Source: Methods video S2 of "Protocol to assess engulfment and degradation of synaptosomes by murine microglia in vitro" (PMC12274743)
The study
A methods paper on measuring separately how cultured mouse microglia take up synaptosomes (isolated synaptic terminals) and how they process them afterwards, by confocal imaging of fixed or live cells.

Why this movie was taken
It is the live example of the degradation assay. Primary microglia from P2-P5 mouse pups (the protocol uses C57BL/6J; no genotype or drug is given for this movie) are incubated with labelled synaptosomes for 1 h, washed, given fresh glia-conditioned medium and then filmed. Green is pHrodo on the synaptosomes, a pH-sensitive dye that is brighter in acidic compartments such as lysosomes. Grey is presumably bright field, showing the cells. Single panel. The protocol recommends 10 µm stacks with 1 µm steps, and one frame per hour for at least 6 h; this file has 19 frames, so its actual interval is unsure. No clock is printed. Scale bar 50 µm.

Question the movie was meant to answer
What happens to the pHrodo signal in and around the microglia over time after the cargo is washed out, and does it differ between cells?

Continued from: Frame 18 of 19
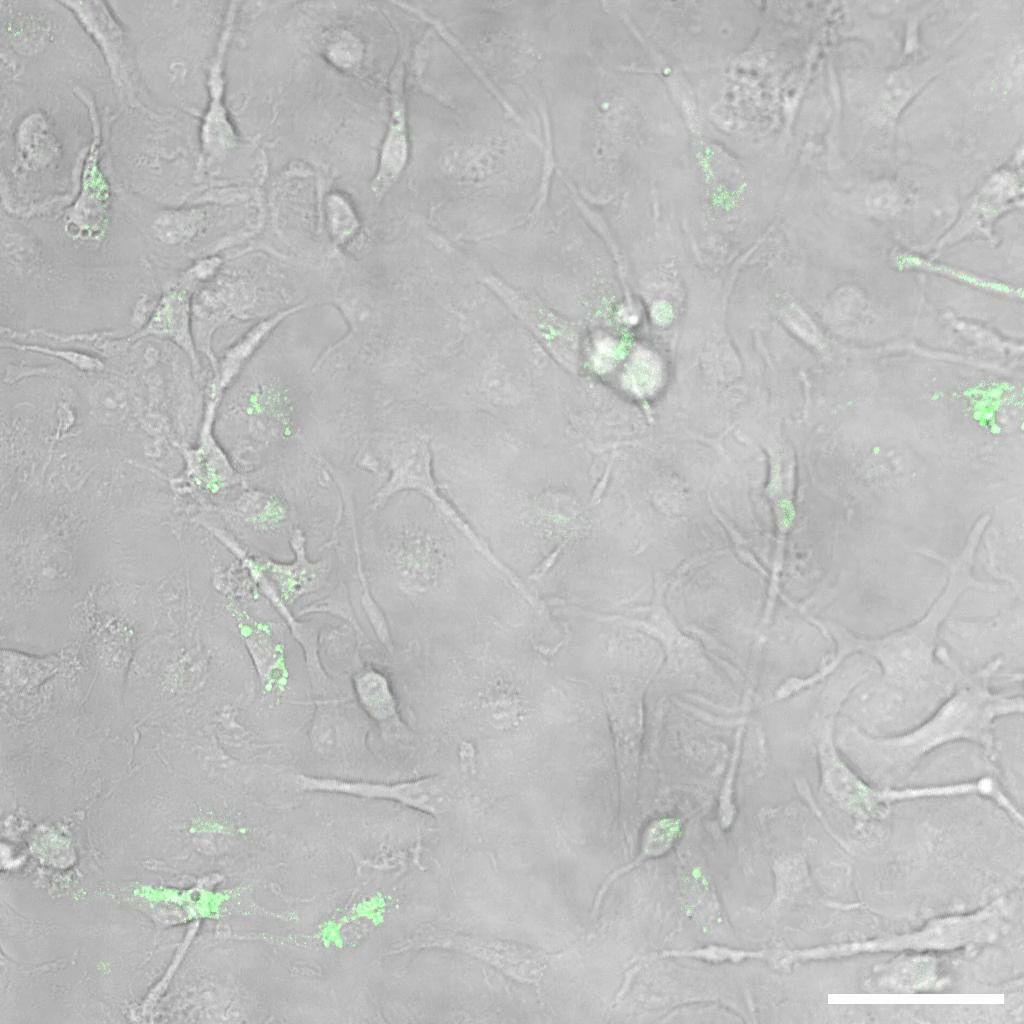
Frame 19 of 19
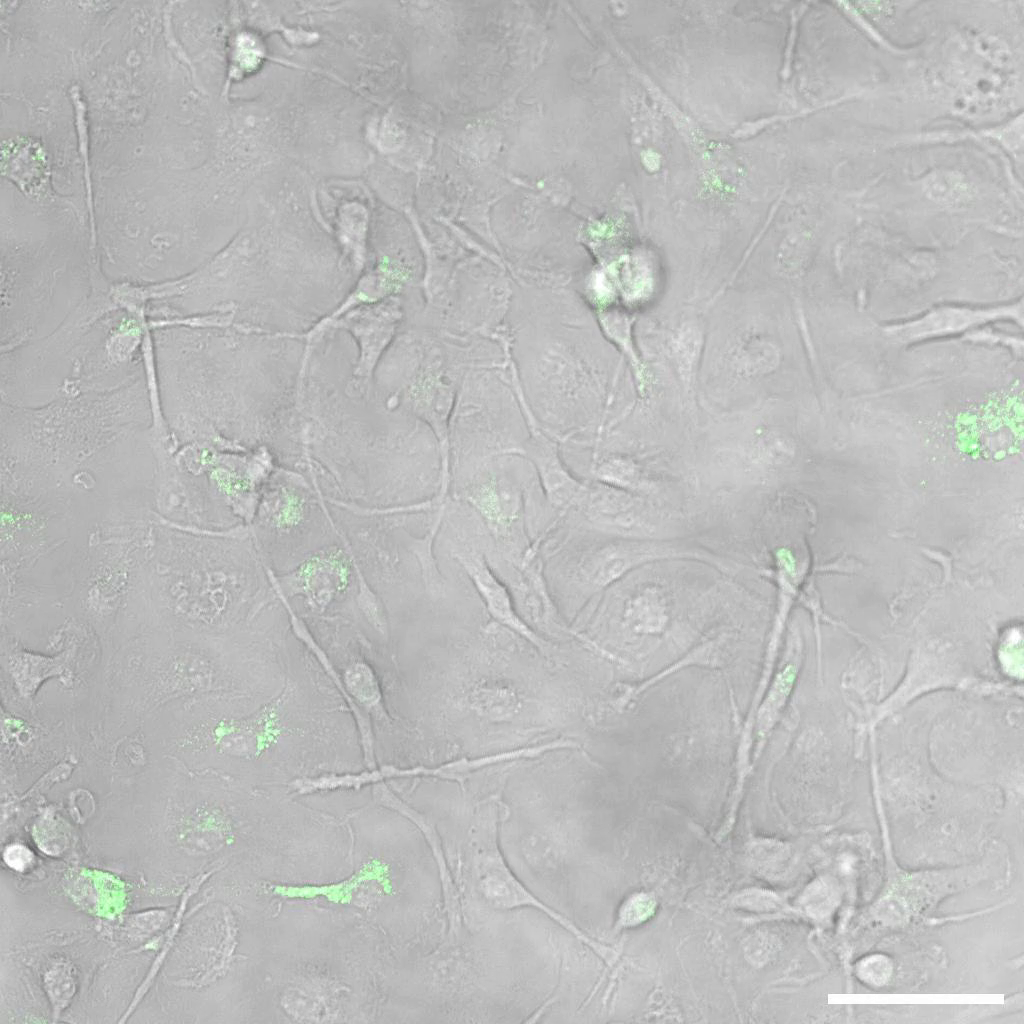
The microglia end the movie with much less visible acidified cargo than they began with, though the final change mostly rearranges what remains. Near the right edge, the packed cell comes further into view and spreads, and its tight cluster opens into separate bodies around the probable nucleus. Its larger labelled area therefore need not mean new acidification; spreading and microtubule transport could produce it. At lower left, one packed cell rounds up with pHrodo massed on one side of its nucleus, while its probable neighbour stretches, and both remain strongly labelled.

At the central cluster, a puncta-filled cell caps the two raised lobes, and a labelled process extends from below. The smaller spheres are no longer beside them, which weakens progressive blebbing; a similar, weakly labelled sphere now lies against a granular cell farther off, so one may have moved or been picked up. The small lower-centre cell is compact again, so its strongly tapered shape was temporary.

Overall, pHrodo has fallen to about a third of its starting level or less, with the remainder concentrated in a few cells. Gradual digestion of synaptosomes is the expected cause. A rate cannot be given, because cells cross the field edges and the dye cannot separate cargo loss from weaker acidification or bleaching.

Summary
Microglia enclose synaptosomes in phagosomes, acidify them and digest the contents in lysosomes. pHrodo reports labelled cargo and acidity together. No clock is printed; hourly frames would make this about 18 h. In frame 1, after washout, many cells already hold perinuclear puncta, in very unequal amounts. The signal holds for three frames, falls by about a quarter by frame 4, drops again by about two fifths between frames 7 and 8, then declines unevenly. In frame 19 the labelled area is between a third and an eighth of that in frame 1, depending on how the brightening background is treated; labelled patches fall from 37 to 17 and large ones (over about 300 µm²) from 11 to 3. Cells meanwhile migrate, stretch and carry their compartments along, probably by actin-driven movement and microtubule transport, and some gather around raised, rounded bodies. Gradual digestion is the likely main cause of the fall. Exchange of cells across the field edges, division, bleaching and focus drift could contribute, although transmitted-light sharpness changes little across the largest drop. In the paper's uptake movie, label instead roughly doubles or more over five frames, so imaging alone does not force a fall on that scale.

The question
The movie answers this largely. Signal stays mostly in puncta inside cells, with little between them, and declines strongly across the field after washout. Cells differ: a packed cell with a round inclusion can be followed from frame 4 to 12 and loses only about a fifth of its signal after frame 7, while the rest of the field loses about half. In frame 19 a packed cell at the right edge lies among many nearly unlabelled ones. This makes unequal clearance likely, but one followed cell is not a comparison of rates, its compartments are partly saturated, and loads already differed in frame 1. Falling signal could mean digestion, weaker acidification, dilution or bleaching; persistent signal could mean slow digestion or continued acidification. In other phagocytes, a fall in pHrodo 6 h after engulfment was attributed to lysosomal degradation of the dye-protein conjugate (PMC11024195).

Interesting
1. Cells converge on rounded bodies at the centre. A loaded process reaches a pair in frame 9, and a labelled cell caps two lobes in frame 19. This could be corpse clearance competing with synaptosome digestion. Contact is clear; engulfment is uncertain, and one small rounded cell regains a process in frame 18, so rounding is not always death. Annexin V, a membrane marker and z-stacks would test it.

2. Many long, thin cells carry little label, while many packed cells are broader (frames 5, 15, 19). Shape may track phagocytic state: bipolar, rod-shaped microglia are a known proliferative form in culture and can turn amoeboid (PMC4250916). Some cells may instead be other glia. The trend is moderate and has exceptions, such as the loaded arc-shaped cell in frame 5. IBA1 staining, tracking and a pH-insensitive second cargo dye would separate uptake, acidity and identity.

3. Clear vacuoles lack pHrodo in some cells (frames 1, 9, 12, 13). They may be macropinosomes or swollen, poorly acidified endosomes. Their lack of signal is fairly certain; their identity is not. Fluid-phase dextran, LAMP1 and a lysosomal pH probe would distinguish these.

